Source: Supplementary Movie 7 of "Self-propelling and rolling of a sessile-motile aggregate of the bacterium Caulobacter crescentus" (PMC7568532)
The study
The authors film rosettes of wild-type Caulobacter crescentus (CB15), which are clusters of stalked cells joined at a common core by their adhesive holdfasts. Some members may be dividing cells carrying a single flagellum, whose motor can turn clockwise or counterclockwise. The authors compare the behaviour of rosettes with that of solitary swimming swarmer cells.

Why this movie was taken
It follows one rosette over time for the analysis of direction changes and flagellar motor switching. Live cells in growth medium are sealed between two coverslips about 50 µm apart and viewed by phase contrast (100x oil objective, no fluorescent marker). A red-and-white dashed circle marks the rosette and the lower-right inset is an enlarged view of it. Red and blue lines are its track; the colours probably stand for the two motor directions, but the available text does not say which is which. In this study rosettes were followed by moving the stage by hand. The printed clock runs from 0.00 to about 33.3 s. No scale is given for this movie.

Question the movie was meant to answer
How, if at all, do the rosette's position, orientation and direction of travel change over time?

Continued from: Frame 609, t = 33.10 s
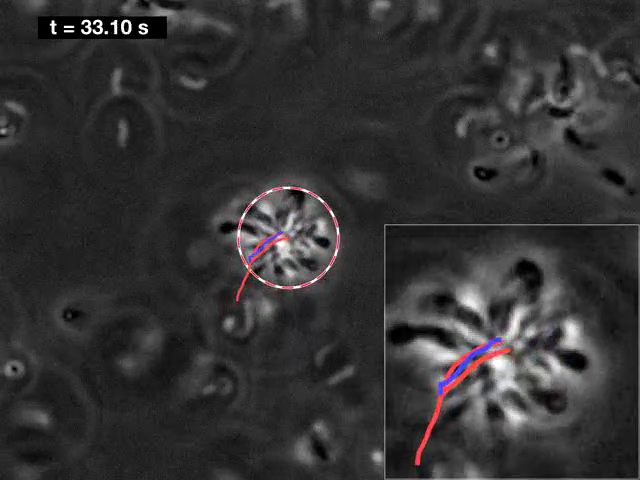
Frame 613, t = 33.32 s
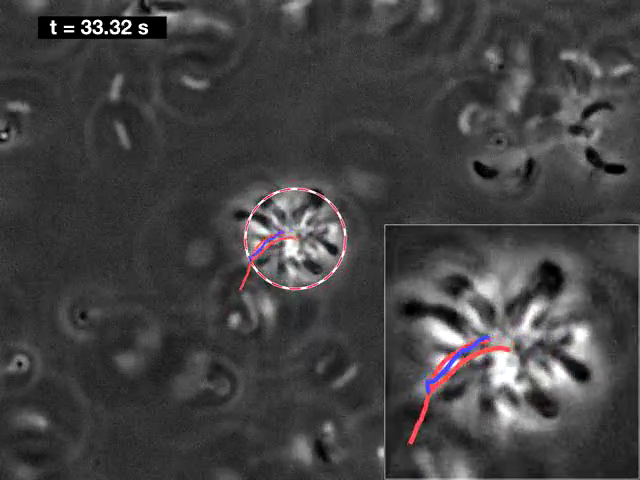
The rosette is still in its last forward run when the movie ends, so its dominant motor probably has not switched again since about 32 s. In 0.22 s it advances only about 7% of its diameter, roughly keeping its speed, with no change of annotation. Its upper and left-flank cells sweep clockwise round the core by about 15° and the right-flank cells by perhaps 5–10°, while the short new stretch of path also bends clockwise. Thrust fixed off-centre on the holdfast-bound cluster still explains this coupling; the smaller turn on the right may reflect slight tilt, but is near the limit of what I can measure.

Several out-of-focus neighbours stay in place, arguing against stage motion. To the upper right, a star of a few cells round one core, probably a small rosette, rearranges much more over the same time, as expected of a cluster with less drag, and its independent motion argues against flow. The run is cut off by the end of recording, so its duration is only a minimum.

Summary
The rosette behaves as a nearly rigid cluster, joined by holdfasts and probably driven by the flagellum of one dividing cell at its edge. With negligible inertia, off-centre thrust would both move and turn it, and motor switching would reverse both. Initially it travels while turning counterclockwise, then at about 0.9–1.0 s reverses into clockwise turning. After a brief return it makes its longest run, from about 2.6 to 6.7 s. Further runs at about 8–10.8 s and 11.2–14 s are separated by short retreats. From 15.2 to about 19.4 s it stutters with little headway while a smaller rosette of about four cells passes close by. It then runs until about 22.4 s and shuttles until about 26.7 s. A run of about 3 s, a retreat from about 30 to 32 s and a final run cut off by the end complete the movie. Changes in cell outline suggest intermittent tilt. Flagella are unresolved, so one dominant motor is an inference.

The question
The movie answers clearly that position, orientation and travel direction all change. Headings reverse abruptly and bend gradually within runs; in the run from 2.6 to 6.7 s the path swings by about 175° while the cluster turns about 215°. Turning reverses within about 0.2 s of most travel reversals, about twenty in all, though the smallest legs are hard to read; the annotation sometimes follows a few tenths of a second later. Clockwise and counterclockwise turns do not cancel: the cluster ends about one and a half turns clockwise of its start.

It answers only partly how motors cause this. The motor, its rotation sense and out-of-plane motion are not visible. Fixed out-of-focus bodies show that the stage did not shift appreciably; independently moving solitary cells and the small rosette argue against flow.

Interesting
The two modes are unequal. Clockwise-turning runs fill about two-thirds of the movie and several last 3–4 s; retreats average about 1 s, reaching 2 s near the end, and are slower. Phases average about 1.5 s, against 0.81 s between switches in wild-type swarmers (PMC4302598). This suggests a biased, slower-switching motor, or brief switches too small to see. I am fairly sure for this rosette, not for others. Labelled flagella and chemotaxis mutants across many rosettes could test it.

Vigorous swimming gains little ground. The rosette swims about ten of its diameters but ends only about a fifth of a diameter from its start, because runs curve and reverse. Off-centre thrust may limit dispersal. The small displacement is secure, the generality uncertain. Longer tracks, sorted by rosette size and flagellum position, would help.

Some legs leave 80–90° off the previous line, notably at about 16.1, 25 and 26 s, all at the start of retreats. Swarmers flick on only one switch, counterclockwise to clockwise (PMC5677366), so a flick is one candidate; tilt or a second motor are others. The stutter could reflect motor signalling or disturbance by the passing rosette. My confidence is low. Fast three-dimensional imaging with labelled flagella could separate these.

